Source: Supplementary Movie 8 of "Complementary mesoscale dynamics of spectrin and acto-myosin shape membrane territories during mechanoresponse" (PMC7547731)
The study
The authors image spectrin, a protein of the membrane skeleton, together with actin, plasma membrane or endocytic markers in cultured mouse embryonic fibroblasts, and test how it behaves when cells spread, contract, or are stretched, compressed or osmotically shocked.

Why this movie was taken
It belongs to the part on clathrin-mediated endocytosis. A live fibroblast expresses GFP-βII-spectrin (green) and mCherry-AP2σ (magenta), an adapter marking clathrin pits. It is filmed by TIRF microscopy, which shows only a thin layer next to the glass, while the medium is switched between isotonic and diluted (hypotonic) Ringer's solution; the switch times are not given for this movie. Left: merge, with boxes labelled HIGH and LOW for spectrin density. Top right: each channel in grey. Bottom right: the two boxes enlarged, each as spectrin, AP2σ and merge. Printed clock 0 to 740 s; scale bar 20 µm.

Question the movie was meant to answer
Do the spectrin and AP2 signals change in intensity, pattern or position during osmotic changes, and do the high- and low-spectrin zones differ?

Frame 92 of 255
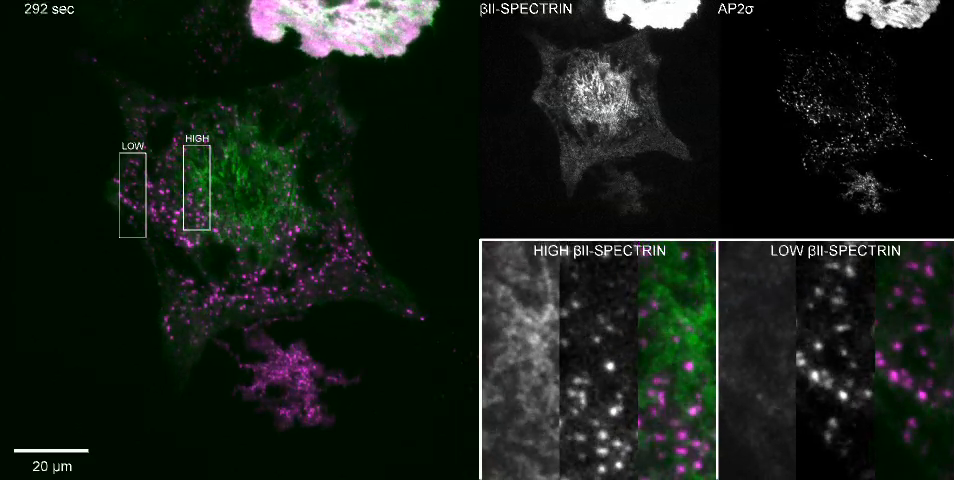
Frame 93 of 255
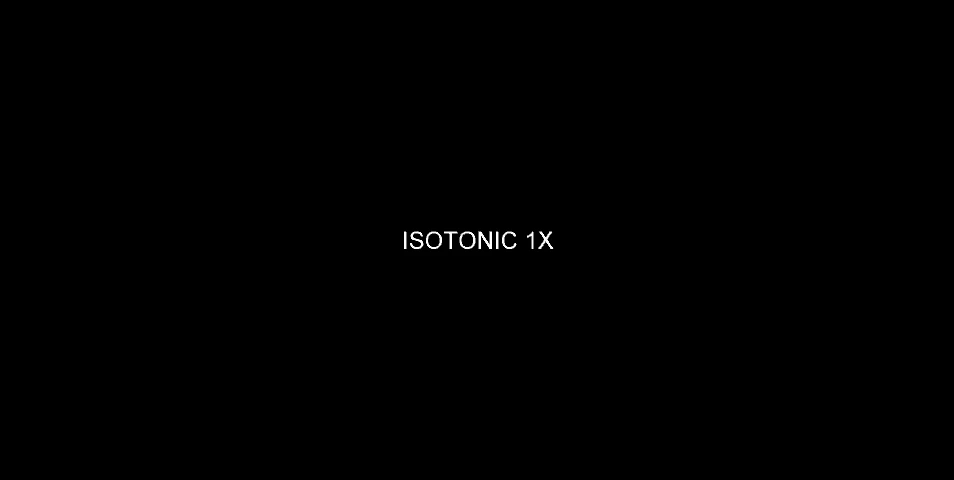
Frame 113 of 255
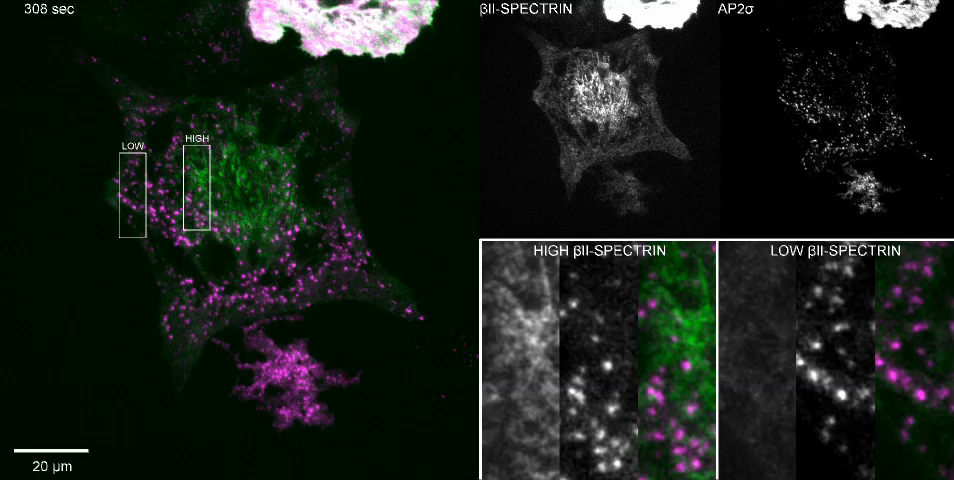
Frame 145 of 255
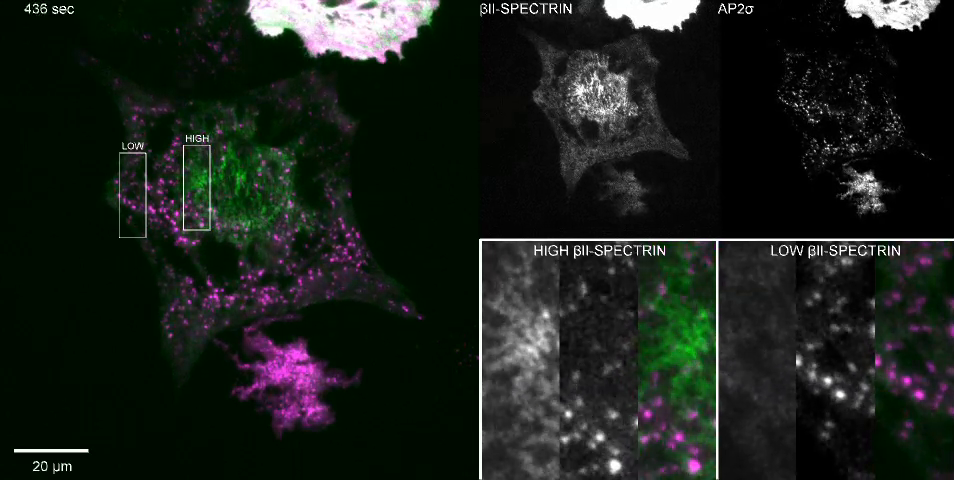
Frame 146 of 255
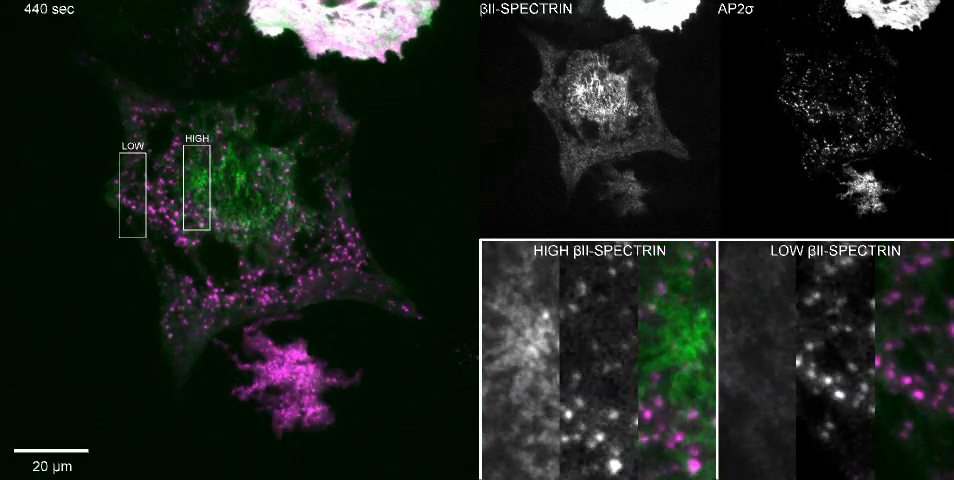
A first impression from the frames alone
A spectrin focus with radiating strands starts forming before isotonic medium returns. Seen: a fine mesh thickens after about 220 s, and by frames 88–92, still hypotonic, strands already converge on a bright focus. It sharpens into an aster-like array by frames 124–131 and lasts to 440 s. Its early onset weakens the idea that slackening on return to isotonic medium created it; the return may only have strengthened it. Known: actomyosin can organise cortical proteins into asters in other cells. Inference: sustained swelling or the volume recovery that follows may trigger cortical contraction that gathers spectrin. Actin and myosin are not imaged and spontaneous remodelling is possible.

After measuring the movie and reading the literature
Spectrin gathers into a focus before medium return
In one swollen fibroblast, the spectrin skeleton is drawn toward a bright focus that starts in dilute medium and strengthens around the return to normal medium; the paper's Figure 8h already shows this event and its timing.

This rests on one focus in one cell. The tests that would settle cause, namely actin and myosin imaging, a membrane marker in this cell and a constant-isotonic control, cannot be run on this movie. The radial-order test was run and came out against an aster: strands are visible, but two scores that recover a synthetic aster show no rise at the focus.

What is seen is a gathering of spectrin. In the first 0.1x block, mesh above a point in the HIGH box moves toward it at about 1.7 um/min and mesh below moves up more slowly. Flow toward a fixed centre rises to about 2 px per 20 s late in that block, and AP2, measured separately, rises to about 1.1. Relative to the high-spectrin cell area, the focus gains 1.35-fold within the block, at the 98th percentile of 243 overlapping boxes, with 5 boxes matching or exceeding it; it gains 1.22-fold across the medium change, and 1.70-fold overall, the most in the cell. Half to two thirds of the rise therefore precedes isotonic medium. The first reader's point about timing holds: slackening did not start the focus, though it may have added to it.

Lateral motion of two labels, and AP2 background almost equal inside and outside the focus, favour transport of cortex over membrane height, which is not excluded.

Several measurements count against swelling as the trigger. Slow convergence was present in isotonic medium, although the focus was not yet denser relative to the whole cell. The second 0.1x block brought dispersal of spectrin. AP2 flow was noisy: high once before the shock, weak in the isotonic block, not reversed in the second shock. A contraction that merely coincided with the first shock remains a serious rival.

Local actomyosin contraction is the likely mechanism by inference only: elsewhere in the paper spectrin moves with actin and myosin nodes, and blebbistatin reduces the coordinated motion; Movie 4 shows spectrin condensing by a myosin node without osmotic change.

The event is in the source paper. Fig. 8h shows the focus with arrowheads, and its kymograph converges through the first 0.1x block into isotonic medium; the text calls it a large condensation zone. Supplementary Fig. 7, at 0.5x, marks no such focus. The nearest other paper opened, PMC11231315, reports spectrin clusters shrinking in 0.5x medium and partly re-forming on return. What remains is a measured onset in one cell, already visible in the published kymograph.

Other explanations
Exclusive alternatives, together with the 0.5 above.
Spontaneous cortical contraction that coincided with the shock: about 0.35. For: convergence before the shock; no gathering in the second shock; 5 of 243 overlapping boxes elsewhere densify as much in the same block; fibroblast and U2OS cortices show spontaneous myosin pulses. Against: the marked rise in inward flow follows the shock.
Membrane height, folding or focus: about 0.1. For: no membrane marker. Against: spectrin and AP2 features move sideways together over minutes; AP2 background is nearly equal inside and around the focus (25.6 vs 24.8, isotonic block).
Slackening on return to isotonic as the initiator: about 0.05. Against: half to two thirds of the rise comes earlier. A contribution is possible: the focus gains 1.22-fold across the medium change, where 16 s separate the frames.
Drift or display scaling: below 0.02. Opposite motion on two sides is not drift; ratios remove gain and bleaching.

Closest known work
PMC7547731 (source, opened): same event and timing in Fig. 8h. What is left is only the explicit statement and measurement of the onset.
PMC11231315 (opened, passages): fibroblast spectrin cluster area falls sharply in 0.5x medium and partly re-forms on return; myosin contractility drives clustering. Differs: overall cluster area and milder shock; here one zone condenses in 0.1x.
PMC7877910 (opened, passages): spontaneous myosin II pulses reorganise the ventral cortex, mostly under the nucleus; no osmotic shock.
PMC6171965 (search abstract only, not opened): model of actin asters from punctuated contractions.

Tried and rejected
Two radial-order scores (structure tensor, ridge Hessian) recover synthetic asters but show no rise at the focus, so the aster shape is a visual impression. One run failed on unequal panel widths and was repeated. In a check the core values before frame 62 and from frame 190 use a fallback position, so I dropped them in favour of fixed boxes. With the alternative centre (88,48) the first-block inward flow is weaker (spectrin median percentile 0.84 rather than 0.94; AP2 0.82 rather than 0.92). The whole-cell panel has 0.2% saturated pixels, some in the neighbouring bright cell. Bright spectrin spots existed before the shock to the right of the box. Movies 3 and 4 were judged by eye.

